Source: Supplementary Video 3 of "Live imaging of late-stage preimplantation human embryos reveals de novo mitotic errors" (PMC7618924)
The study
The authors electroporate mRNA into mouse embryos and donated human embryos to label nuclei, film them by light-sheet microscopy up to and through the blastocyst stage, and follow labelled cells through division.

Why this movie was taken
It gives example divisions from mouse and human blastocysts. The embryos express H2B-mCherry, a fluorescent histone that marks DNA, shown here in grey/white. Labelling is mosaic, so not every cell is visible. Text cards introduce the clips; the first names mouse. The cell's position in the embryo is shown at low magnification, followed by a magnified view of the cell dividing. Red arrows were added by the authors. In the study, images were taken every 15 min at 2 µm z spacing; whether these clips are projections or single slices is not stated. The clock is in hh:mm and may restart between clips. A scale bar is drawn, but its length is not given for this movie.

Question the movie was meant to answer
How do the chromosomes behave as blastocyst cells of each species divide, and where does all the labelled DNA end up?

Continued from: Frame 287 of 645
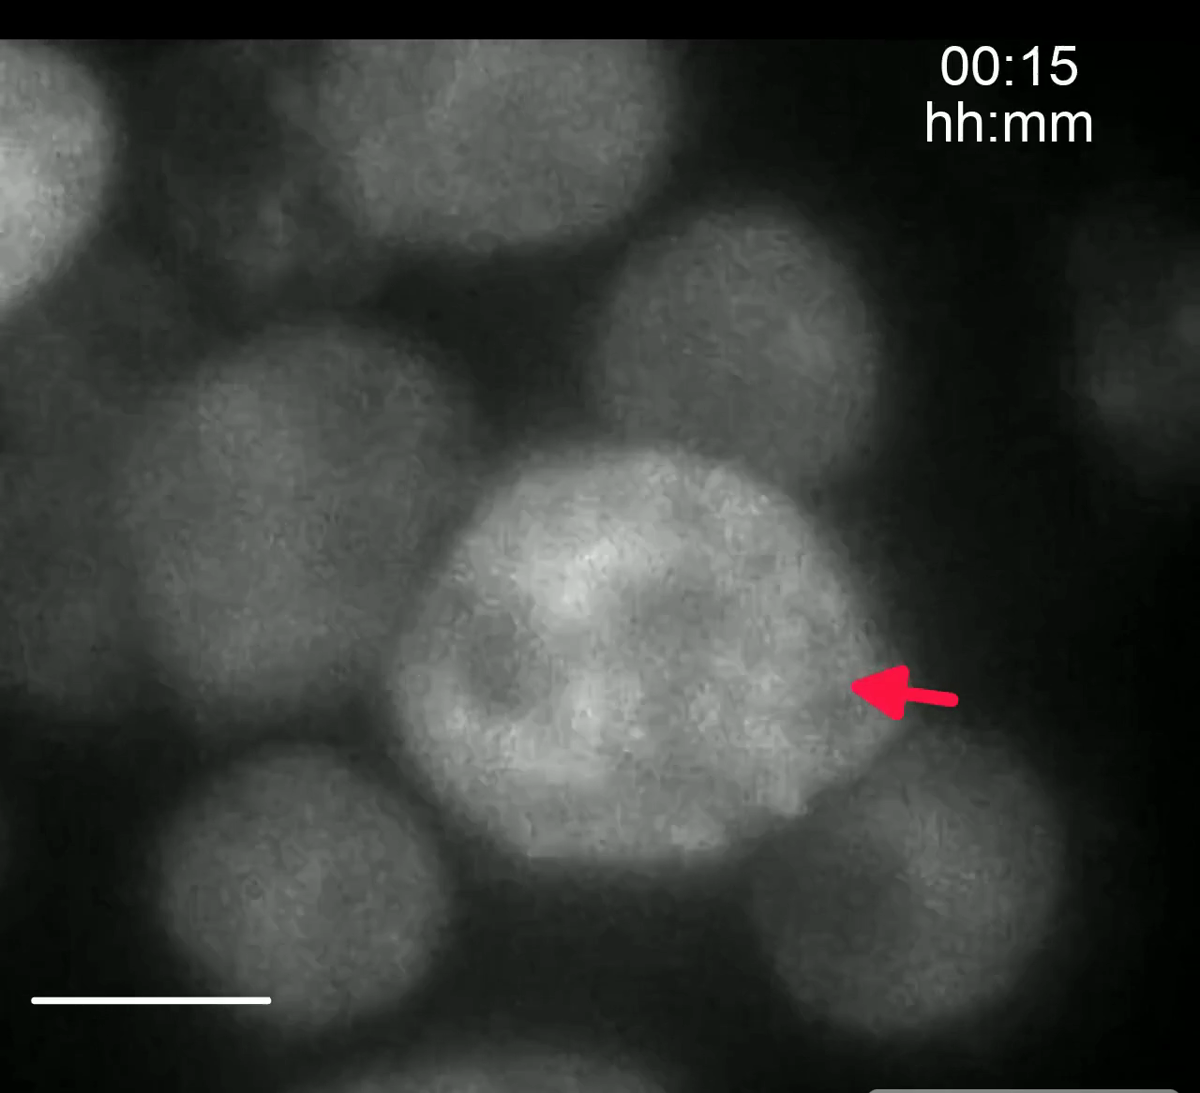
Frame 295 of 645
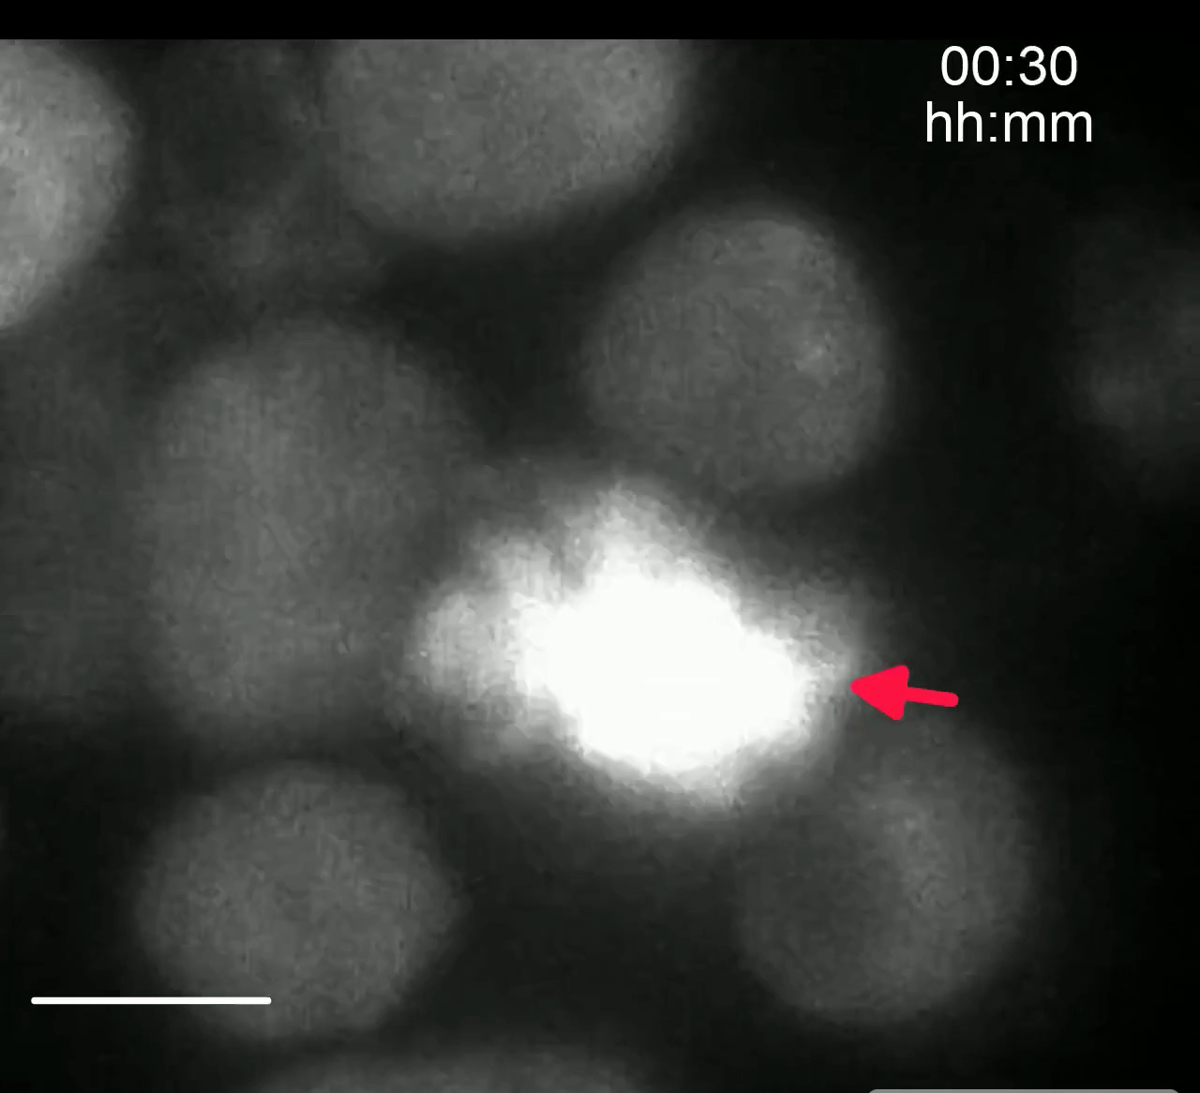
The arrowed cell has now entered mitosis: within one 15-min sampling step, its single rounded nucleus has become a compact, ragged chromatin mass. This confirms that the earlier coarsening was prophase, and it makes mitotic exit without segregation an unlikely explanation for the interphase nucleus seen before.

The smooth nuclear outline and the nucleolus-like dark zone have both gone, so the envelope has probably broken down. After breakdown, condensin I reaches the chromosomes and completes compaction while microtubules start gathering them. H2B-mCherry is packed more densely, which fits the strong brightening in this cell alone.

Dimmer lobes extend from the saturated core on both sides. They are probably chromosome arms or chromosomes not yet congressed, though out-of-focus chromatin could look similar. Together with the broad core, they favour prometaphase over a finished metaphase plate. The lobe near the arrow cannot be called lagging, because no separated sister sets are visible yet.

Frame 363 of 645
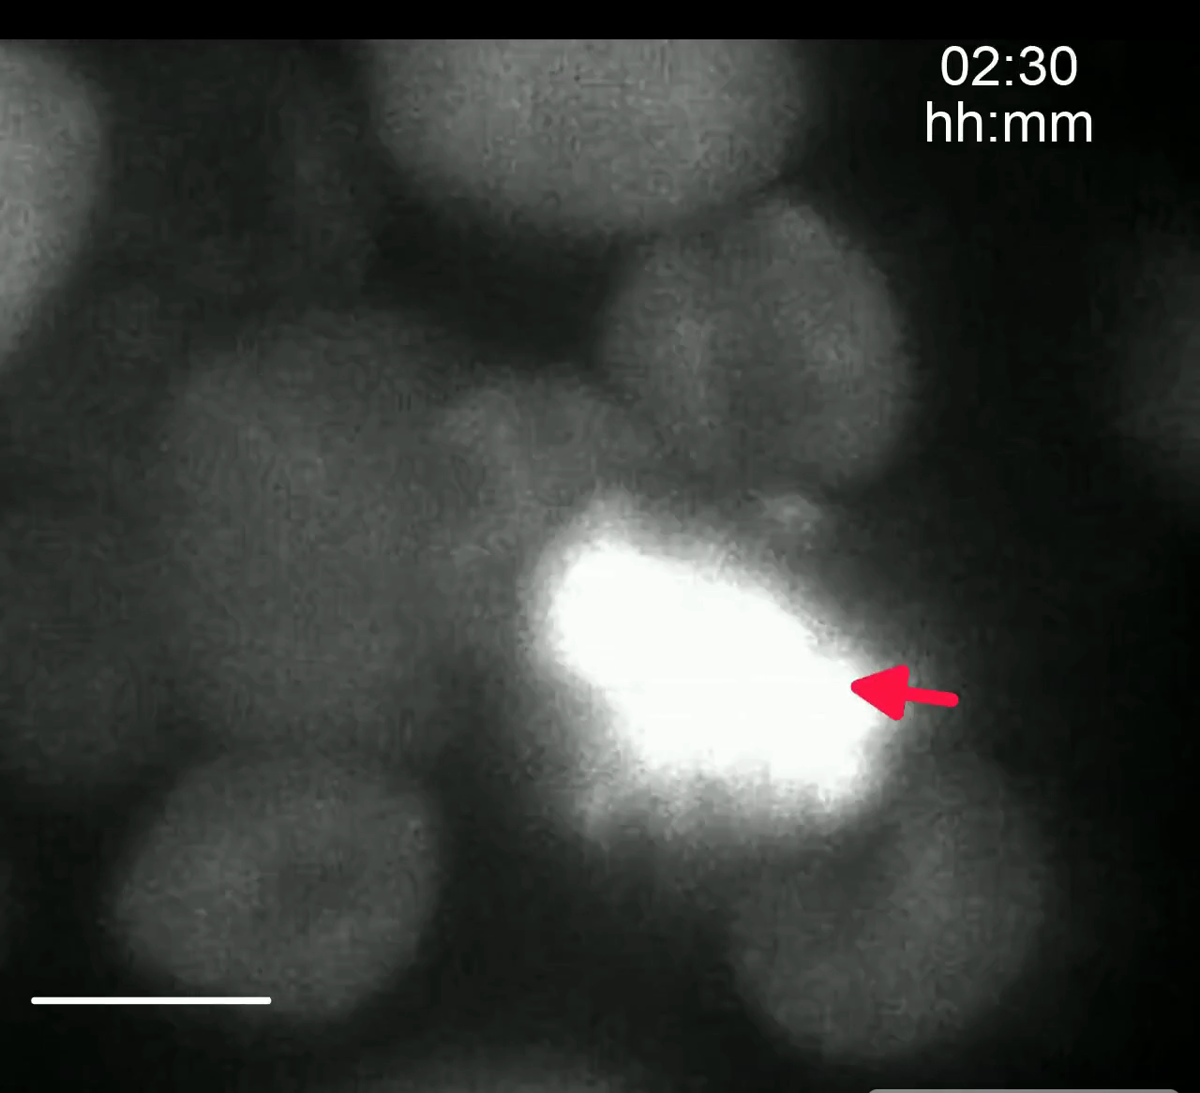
The cell remains in prometaphase or metaphase for two hours without separating its sister chromatids. By 01:00 most of the dim outer lobes have been drawn in, and the H2B-mCherry mass then forms a thick, slanted band, as expected when kinetochore-microtubule pulling and chromokinesins gather chromosomes toward the spindle equator. The band's ragged edges keep changing between time points, so this is a live delay rather than a held image.

In early mouse embryos, envelope breakdown to anaphase takes a median of about 1.6–1.9 h in the first division and 1–1.3 h in the second (PMC5575289), so this blastocyst cell appears slow. Unattached kinetochores keeping the checkpoint active could explain that, although the checkpoint is reported to be weak in mouse embryos, which can ignore single uncongressed chromosomes (PMC10965688). Slow spindle assembly, phototoxicity or histone overexpression could contribute.

A faint projection stands out from one face of the band at 02:15 and 02:30; by 02:45 a small, dim chromatin body lies just off that face, beside a neighbouring nucleus. It may be a chromosome that has not congressed, or the tip of an arm joined to the band out of focus. It is not yet a lagging chromosome, because anaphase has not begun.

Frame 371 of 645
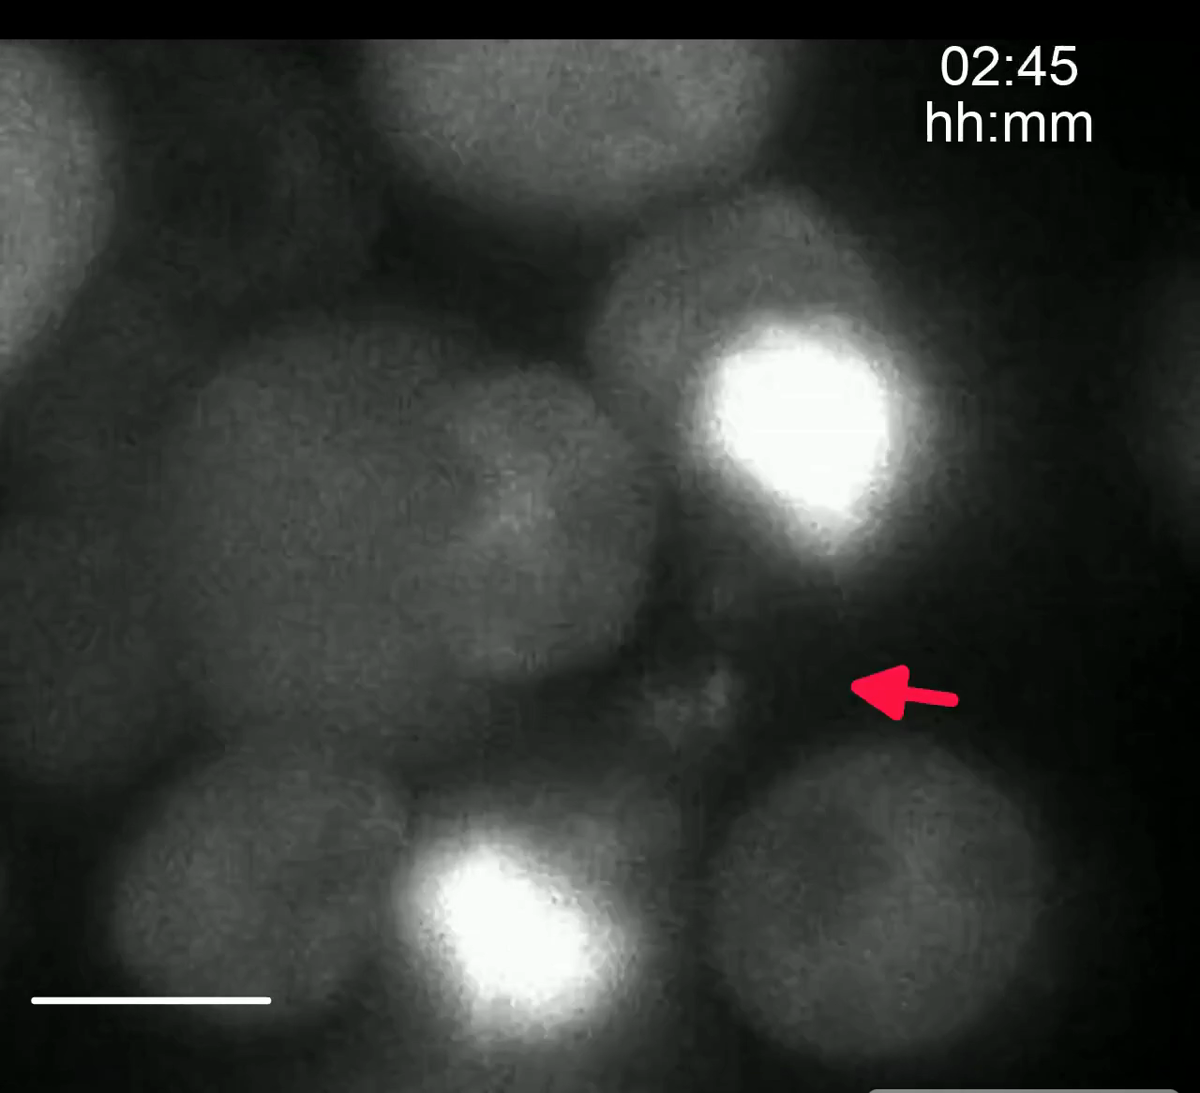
The cell has entered anaphase and split its chromosomes, but a little DNA has stayed behind. Within one 15-min step the single plate becomes two compact H2B-mCherry masses, far apart along an axis roughly perpendicular to the old band. This supports a metaphase plate, and the wide gap suggests late anaphase or early telophase, after separase cut cohesin and spindle elongation helped carry the sets apart. Mitosis had lasted about 2 h 15 min.

A small, dim, two-lobed chromatin body lies near the midzone, about equally far from both masses and separate from them. This is the first good evidence of lagging. Merotelic attachment would explain how anaphase began without the checkpoint detecting the error. A chromosome that never aligned is also possible, because mouse embryos are reported to enter anaphase despite single uncongressed chromosomes (PMC10965688); so is an acentric fragment or a broken bridge. Its faintness fits little DNA, or chromatin out of focus.

The body seen beside the plate 15 min earlier, at 02:45, may be the same one, but the sampling is too coarse to link them. Whether it rejoins a daughter nucleus or forms a micronucleus is still open.

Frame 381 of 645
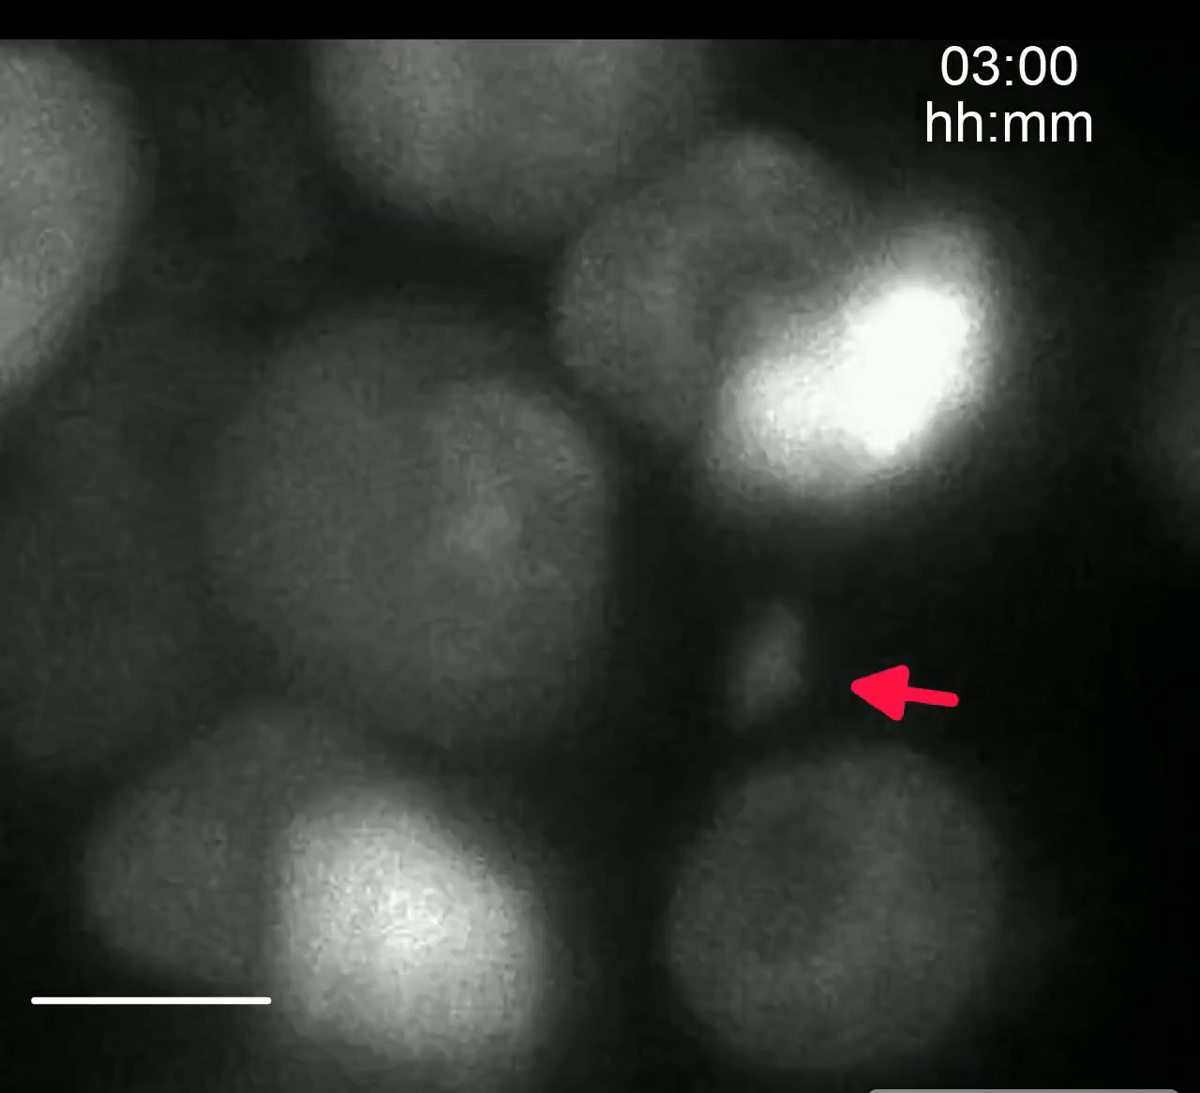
The cell is leaving mitosis and rebuilding two daughter nuclei, but the lagging DNA has joined neither. As Cdk1 activity falls, chromosomes normally loosen while nuclear envelopes reform and import resumes. In the daughter farther from the arrow, H2B-mCherry now fills a larger, dimmer, smoother nucleus, fitting telophase or early G1. Its sister remains brighter and elongated, with a dimmer lobe. Sisters usually exit mitosis nearly together, so orientation or focal depth may exaggerate that difference.

The nuclei have moved farther apart, probably through late spindle elongation and the daughters spreading after cytokinesis, although the membranes are unlabelled. The stray chromatin has changed from two faint lobes to one smoother, compact body, now nearer the brighter daughter, mainly because the other nucleus has withdrawn. This persistence makes an out-of-focus arm unlikely and supports true lagging. The body is probably becoming a micronucleus, but its envelope, and which daughter inherits it, cannot be seen.

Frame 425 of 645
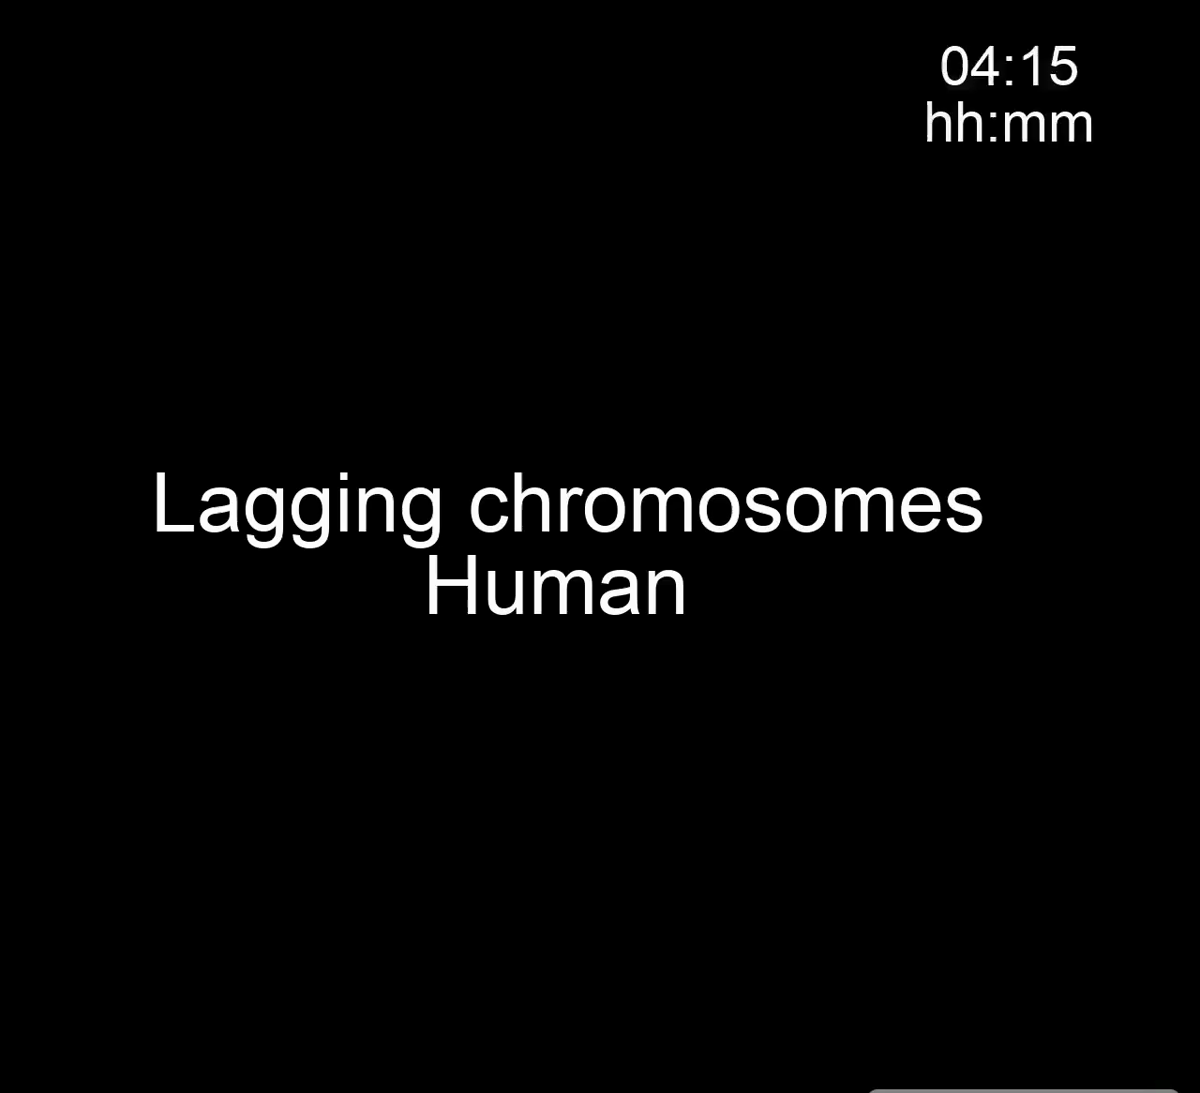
The mouse daughters have entered interphase with a small part of their genome left outside both main nuclei, most likely as a micronucleus. Between 03:15 and 03:30 the brighter daughter loosens its compact chromatin. By 04:15 both daughters have large, rounded nuclei with evenly spread, dimmer H2B-mCherry, as expected in early G1 when nuclear import swells the new nuclei. The sisters now look more alike, so their earlier difference was largely a brief lag or an effect of orientation.

The stray chromatin rounds up and moves closer to the brighter daughter by 03:30, and it keeps that place, about one-fifth as wide as the daughter nucleus, without fusing. Its roundness fits a separate envelope. It is much nearer this daughter than the other, which suggests that this one inherited it, but it sits in the gap between this nucleus and a dim neighbour's, slightly nearer the neighbour's. With neither envelope nor cell membrane labelled, the owner is not proven. Elsewhere, micronuclei often replicate poorly and rupture, but nothing here shows this one's later fate.

The human card shows no cells yet, so nothing can be compared between species.

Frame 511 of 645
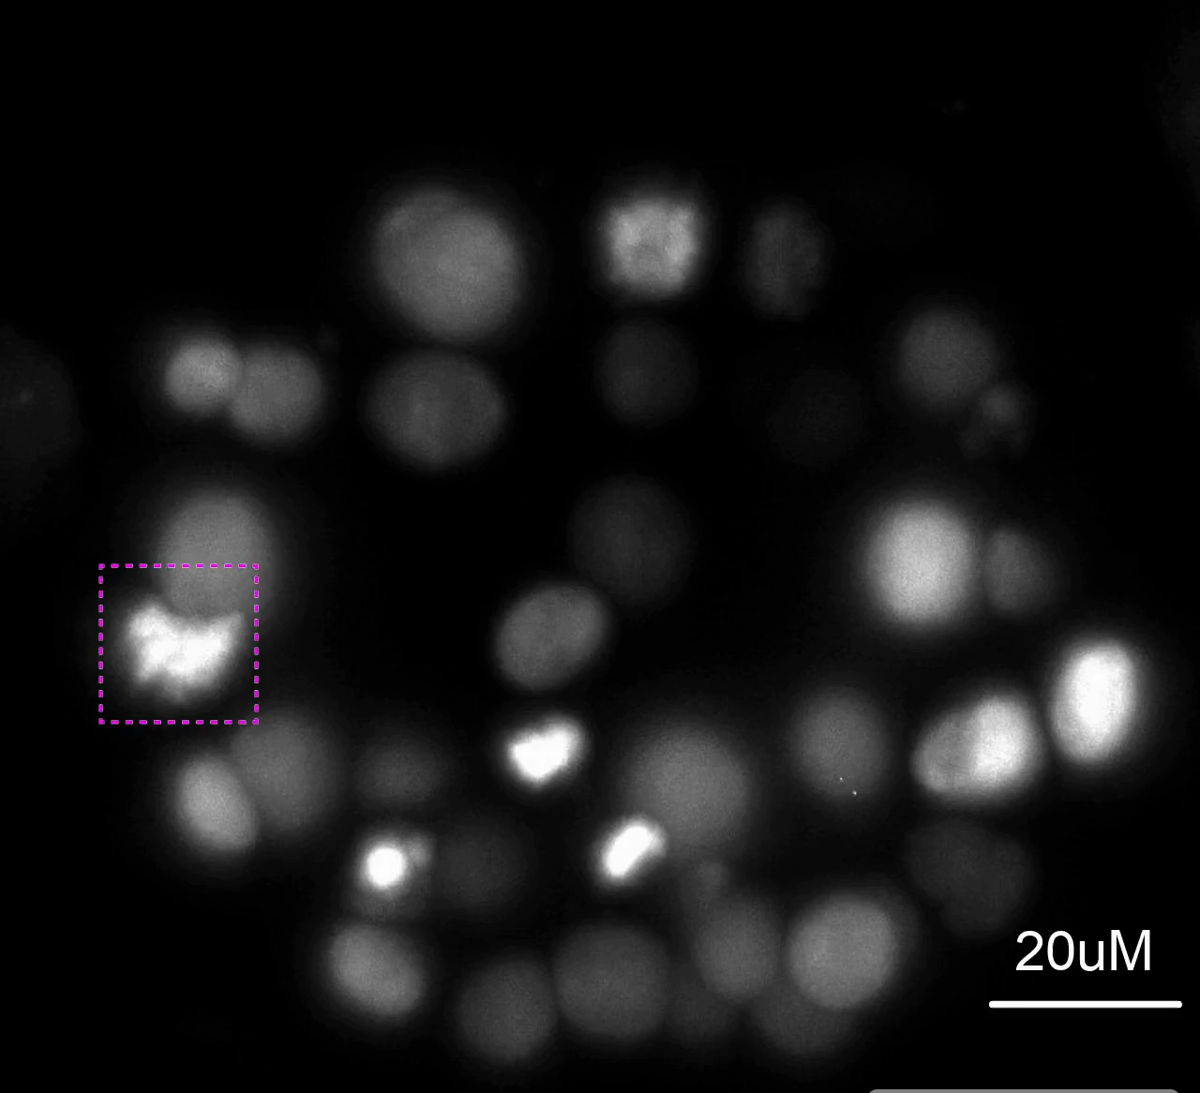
A cell in the human blastocyst is in mitosis, probably prometaphase. In the boxed cell, H2B-mCherry marks a ragged, condensed mass about 12 by 10 µm, notched on the side facing its neighbour's nucleus. Chromosomes often form such a ring or horseshoe around the early spindle before congressing, though a bent or tilted plate would look similar. No separated sister sets are visible, so lagging cannot yet be judged.

The cell sits near the embryo's edge, with only one faint nucleus visible further out, and beside a nucleus-poor interior that may be the cavity, so trophectoderm is likely but unproven without a lineage marker.

Other cells are also condensing chromatin. One coarse, blocky nucleus may be in late prophase. Two compact bodies about 14 µm apart could be sister sets in late anaphase or telophase, or unrelated cells. A dense, smooth sphere with a small satellite looks more like a pyknotic, dying cell; cell death is common in human blastocysts, but a single time point cannot confirm it here.

